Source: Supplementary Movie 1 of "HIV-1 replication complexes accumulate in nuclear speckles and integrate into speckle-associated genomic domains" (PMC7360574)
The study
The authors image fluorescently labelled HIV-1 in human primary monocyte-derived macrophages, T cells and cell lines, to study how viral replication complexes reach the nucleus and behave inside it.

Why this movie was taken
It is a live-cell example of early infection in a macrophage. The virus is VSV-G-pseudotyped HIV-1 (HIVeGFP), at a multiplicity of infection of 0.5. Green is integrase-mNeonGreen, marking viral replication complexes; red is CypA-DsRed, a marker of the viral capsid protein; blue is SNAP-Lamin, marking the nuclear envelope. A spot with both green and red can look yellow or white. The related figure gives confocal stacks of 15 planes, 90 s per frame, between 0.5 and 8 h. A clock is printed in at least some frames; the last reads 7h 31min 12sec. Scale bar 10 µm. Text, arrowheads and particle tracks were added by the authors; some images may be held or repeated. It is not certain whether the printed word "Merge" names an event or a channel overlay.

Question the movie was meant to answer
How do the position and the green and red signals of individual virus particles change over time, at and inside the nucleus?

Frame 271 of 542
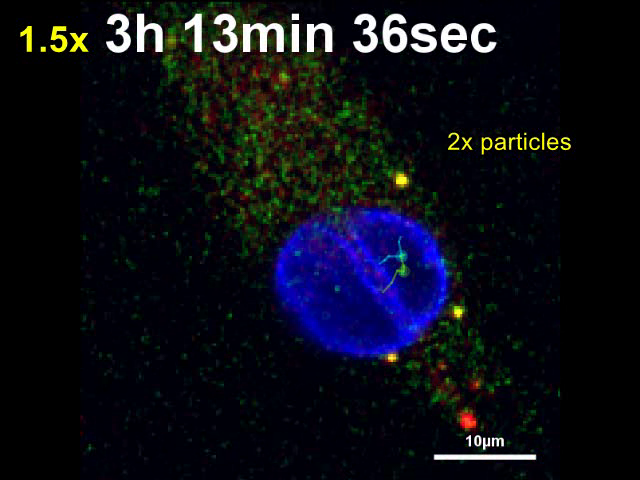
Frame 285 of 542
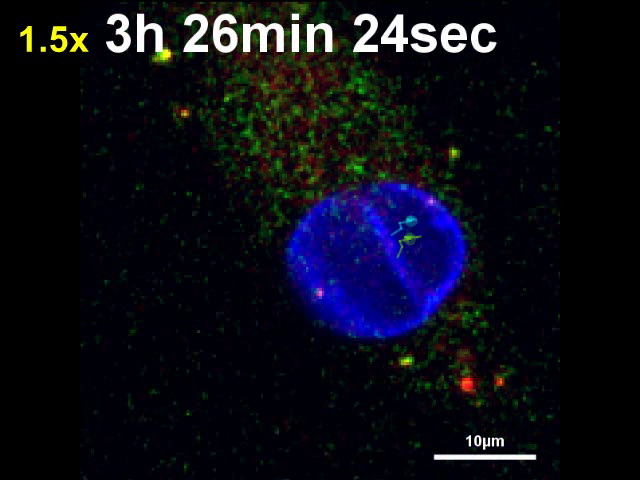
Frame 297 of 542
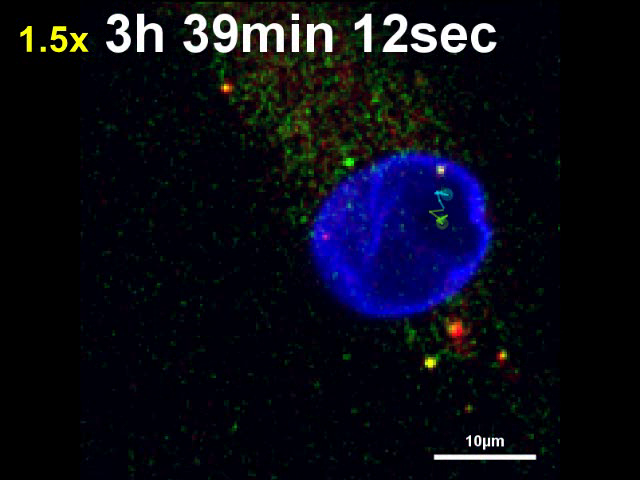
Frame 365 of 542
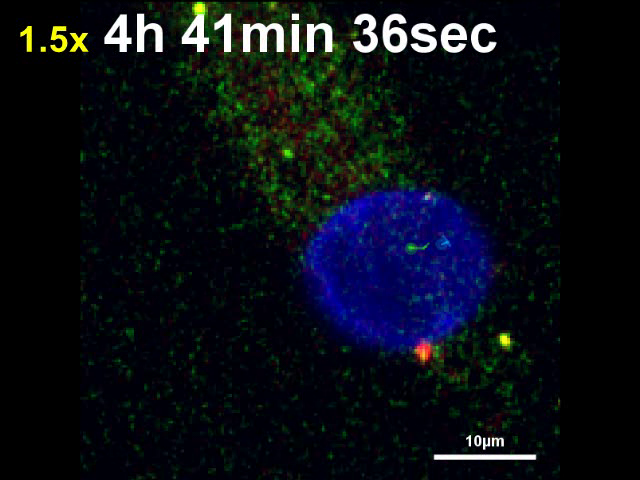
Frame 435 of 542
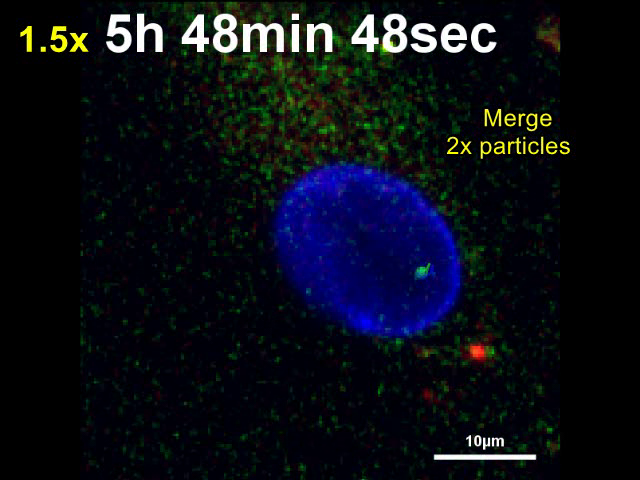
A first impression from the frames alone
Repeated close approaches do not hold the complexes together, but the last one does. Frames: the complexes come within about 1-1.5 µm around 3 h, at 3 h 16-20 min and at 3 h 49 min, then separate to about 3 µm by 4 h 42 min. After joining at about 5 h 46 min they show no separation through renewed folding and relaxation until 7 h 31 min. Inference: projected proximity alone is not sufficient. A change in the complexes, such as recruited CPSF6 or a remodelled capsid, or in their host compartment, such as two speckles fusing, could make late contact adhesive. Known: clustering with CPSF6 at speckles is reported in macrophages. A switch in stickiness is a guess from one pair.

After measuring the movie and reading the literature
Two HIV complexes near-miss, then join
In one macrophage nucleus, two HIV complexes come to about one micrometre apart several times and part again before finally overlapping and staying together, a history that the source paper already plots.

What cannot be tested here comes first: there is no depth information, no speckle or CPSF6 label, and one pair in one cell. Any mechanism is therefore inference.

The movie contains about 142 unique images, about 3.2 minutes apart. I measured the projected distance between the two complexes in 47 of the 56 images from 2h25 to 5h21. They approach and part repeatedly: 1.5 µm at 2h54, 1.4 µm at 3h16, 1.5 µm at 3h58. The closest approach, which the first reader missed, is 0.9-1.3 µm at 4h11-4h17; they then open to 3.4-3.7 µm. The last approach begins around 5h20, and one spot remains from about 5h45.

Two points weaken the contrast. First, 0 of 47 measured distances were below 0.9 µm, and projection only makes distances look smaller, so these were near-misses. In two unmeasured images, at about 2h58 and 3h48, the tracks overlap and contact cannot be excluded. Second, the pair is not perfectly fixed afterwards: markers lie 1.0 µm apart at about 6h12, and the published trace rises to about 1 µm near 6.3 and 7.1 h. No wider reopening was seen.

The late togetherness still differs from the earlier wandering: walks built from the earlier relative steps never stayed within 1.2 µm for 32 steps in 20,000 trials. That assumes both complexes are present. Evidence against this is real: the second one is near background in six of the seven images measured from 5h02 to 5h34, the joined spot is not clearly brighter (painted markers), and Suppl. Fig. 2b shows no clear lasting rise at its mergers. Single-slice images and the modest rise in Fig. 1 support a merger.

The simplest reading is several near-misses, then capture on real overlap, perhaps in a shared speckle. The paper supports CPSF6-dependent tethering and stable clusters, not for this pair. A switch in stickiness is neither needed nor excluded. Speckle fusion is possible; fusion of HIV-induced CPSF6 puncta with speckles has been filmed in HEK293 cells. Nuclear shape contributes little (rho 0.37).

One of two other movies opened gives a loose repeat: in Movie 2 a companion spot hovers at about 1.0-1.6 µm before mostly one spot is seen. Movie 3 cannot test approach.

Fig. 1b already plots this history, dips and reopening included, and the legend says the complexes merge and stay together. The finding is the paper's own data with an unsupported mechanism added.

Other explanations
1. Adhesion switch (CPSF6 loading or capsid remodelling makes late contact sticky): about 10%. For: late overlap holds, early approaches did not; contact at 255 or 308 is not excluded. Against: no resolved early contact (0 of 47); no CPSF6 label.
2. Two speckles, each holding a complex, later fuse: about 12%. For: fusion of HIV-induced CPSF6 puncta with speckles has been filmed. Against: no speckle marker here.
3. The second complex dims or leaves the projected planes and its track is continued on the first: about 18%. For: its signal is near background in six of the seven images measured from 5h02 to 5h34, and the joined spot reads like the first alone; Suppl. Fig. 2b shows no clear lasting INmNG rise at its two mergers (by eye); a reviewer questioned particle identity across jumps in several movies. Against: Fig. 1a shows two spots in single Z-slices at 5:57:36 and one at 6:00:51, and Fig. 1b marks a modest INmNG rise.
4. Nuclear shape change drives projected distance: a contributor at most. Spearman rho 0.37 with projected area, p=0.02, n=40 autocorrelated timepoints.

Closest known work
PMC7360574 (source, opened) is nearest: same pair, same distance trace, and 'merge and stay together'. What is left as new is only the contact-by-contact comparison, which the data do not support.
PMC12774418 (opened, passages): HIV-induced CPSF6 puncta form apart from speckles, migrate and fuse with them, filmed in HEK293 cells; puncta with speckles, not two IN-labelled complexes in macrophages.
PMC7780146 (opened, passages): viral genomes cluster in macrophage nuclear niches with CPSF6 and speckle factors; passages read describe clusters, not approaches.
PMC12811339 (opened, passages): capsid structures cluster in macrophage speckles and leave when LEN or PF74 displaces CPSF6; bears on tethering, not on approach history.
PMC11125723 (opened, passages): long-lived CPSF6 puncta; states that puncta were not imaged live.
PMC10117160 and PMC10325960 (abstract/opening only): HIV-induced CPSF6 condensates.

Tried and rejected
Nuclear area and axes as the explanation of distance: weak correlation only. Earlier wandering continued after joining: rejected by resampled steps, conditional on both complexes being present. Brightness as a test of merger: no clear gain in the movie, inconclusive because markers are painted over the spots. Filling the nine unmeasured images: the second spot could not be placed reliably in them. Movie 3 as a test of approach: clusters are already formed. Movies 4-7 not opened: their descriptions concern CPSF6 mobility and PF74 displacement in TZM-bl cells.

